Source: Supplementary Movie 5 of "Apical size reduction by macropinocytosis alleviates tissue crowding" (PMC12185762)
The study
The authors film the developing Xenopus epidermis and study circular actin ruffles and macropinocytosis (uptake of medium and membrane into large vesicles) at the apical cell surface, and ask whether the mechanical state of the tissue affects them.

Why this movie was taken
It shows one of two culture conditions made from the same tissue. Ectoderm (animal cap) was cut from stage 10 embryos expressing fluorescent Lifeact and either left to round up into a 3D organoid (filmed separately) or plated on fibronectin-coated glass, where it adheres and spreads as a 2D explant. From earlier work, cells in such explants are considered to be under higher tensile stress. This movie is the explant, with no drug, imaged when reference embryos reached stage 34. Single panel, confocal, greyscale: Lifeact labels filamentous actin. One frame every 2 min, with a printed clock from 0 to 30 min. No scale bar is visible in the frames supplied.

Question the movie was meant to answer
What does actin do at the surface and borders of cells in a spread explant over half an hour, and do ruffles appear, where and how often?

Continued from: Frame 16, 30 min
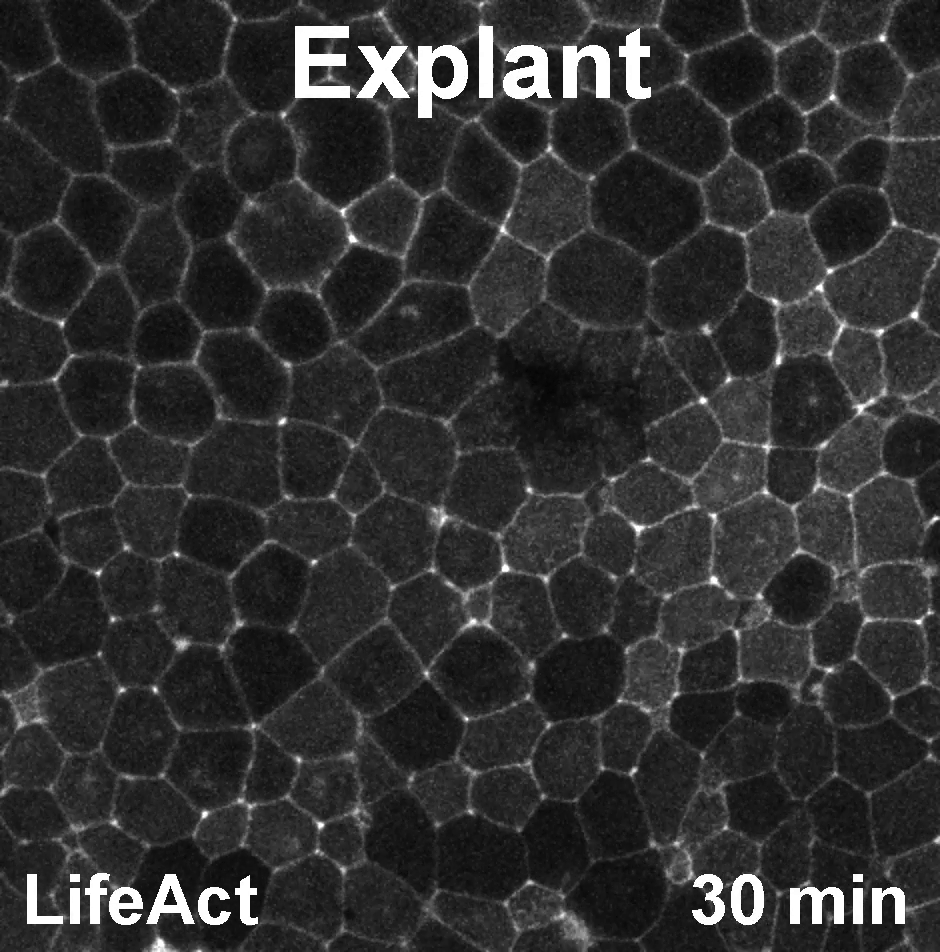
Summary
The explant's surface cells form a sealed epithelium in which F-actin is organised mainly at junctions and vertices, with a weak cortex beneath each apical membrane. This scaffold held for 30 min: the cells that could be followed kept almost all their contacts, while actin within them probably kept turning over.

The largest event was shared. Between 6 and 8 min, neighbouring cells along the upper edge raised apical actin together; over 8–10 min, 16 of 34 measurable cells there rose by more than 8%, against 2 of 98 elsewhere. Responders averaged about +20%, lost about 5% of their apical area by 10 min, and had mostly recovered their resting actin level by 12 min. It was thus a brief regional pulse of cortical assembly and weak contraction, without ruffles.

Other activity was local. One dark cell on the left made apical patches at 18 and 24 min, and a small cell near the upper edge made a cluster at 26 min. One junction on the left flared at 20 min only. Junctional actin beneath a wedged cell peaked at 12 and 24 min. Several central spots were long-lived: two beside the dark patch and one in a brighter cell lasted throughout, and one above the patch persisted until 14 min and was barely distinct by 16 min.

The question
Actin in this spread explant mainly lines borders and vertices, and returns to that state after the pulse at 8–10 min. I saw no circular ruffle in any of the 16 frames. The nearest candidates, the left dark cell at 24 min and the small cell at 26 min, made only puncta, and the ring-like spot beside the dark patch never opened or closed.

The movie answers its own half well: ruffles of the kind seen in the companion organoid movie, where bright actin rings appear in almost every frame over about half an hour, are absent here. The same ring search found none in the explant. In an embryo filmed for the study one ruffle took several minutes to open and close, so 2 min sampling should catch such events; tiny or fast ones could be missed. The movie shows neither medium uptake nor tension, so tension as the cause still needs direct manipulation.

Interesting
First, the pulse at 8–10 min behaves like epithelial excitability. In Xenopus gastrulae, wounding sends calcium and apical F-actin waves across cells (PMC10918254), and extracellular ATP drives brief contraction (PMC12516192). I am confident of a regional actin rise with slight shrinkage, but not of its trigger, and 2 min sampling is too slow to show the direction of spread. A calcium sensor, frames every few seconds and a P2Y2 block would test it. It also suggests that a contractile actin pulse alone is not enough to make ruffles.

Second, the spot in the cell beside the dark patch stays central from 0 to 30 min, shifting between ring, hook and filled spot. It could be an actin collar around a cilium or a stalled membrane pit; its persistence is clear, its identity is not. Cilium and membrane markers, with fluorescent dextran in the medium, would help.

Third, the cells that joined the pulse were on average smaller than their neighbours along the upper edge. Perhaps less stretched apical surfaces respond more readily, but this is one region in one explant, so confidence is low. Response could be plotted against apical area in faster movies, then measured after local stretch or release.

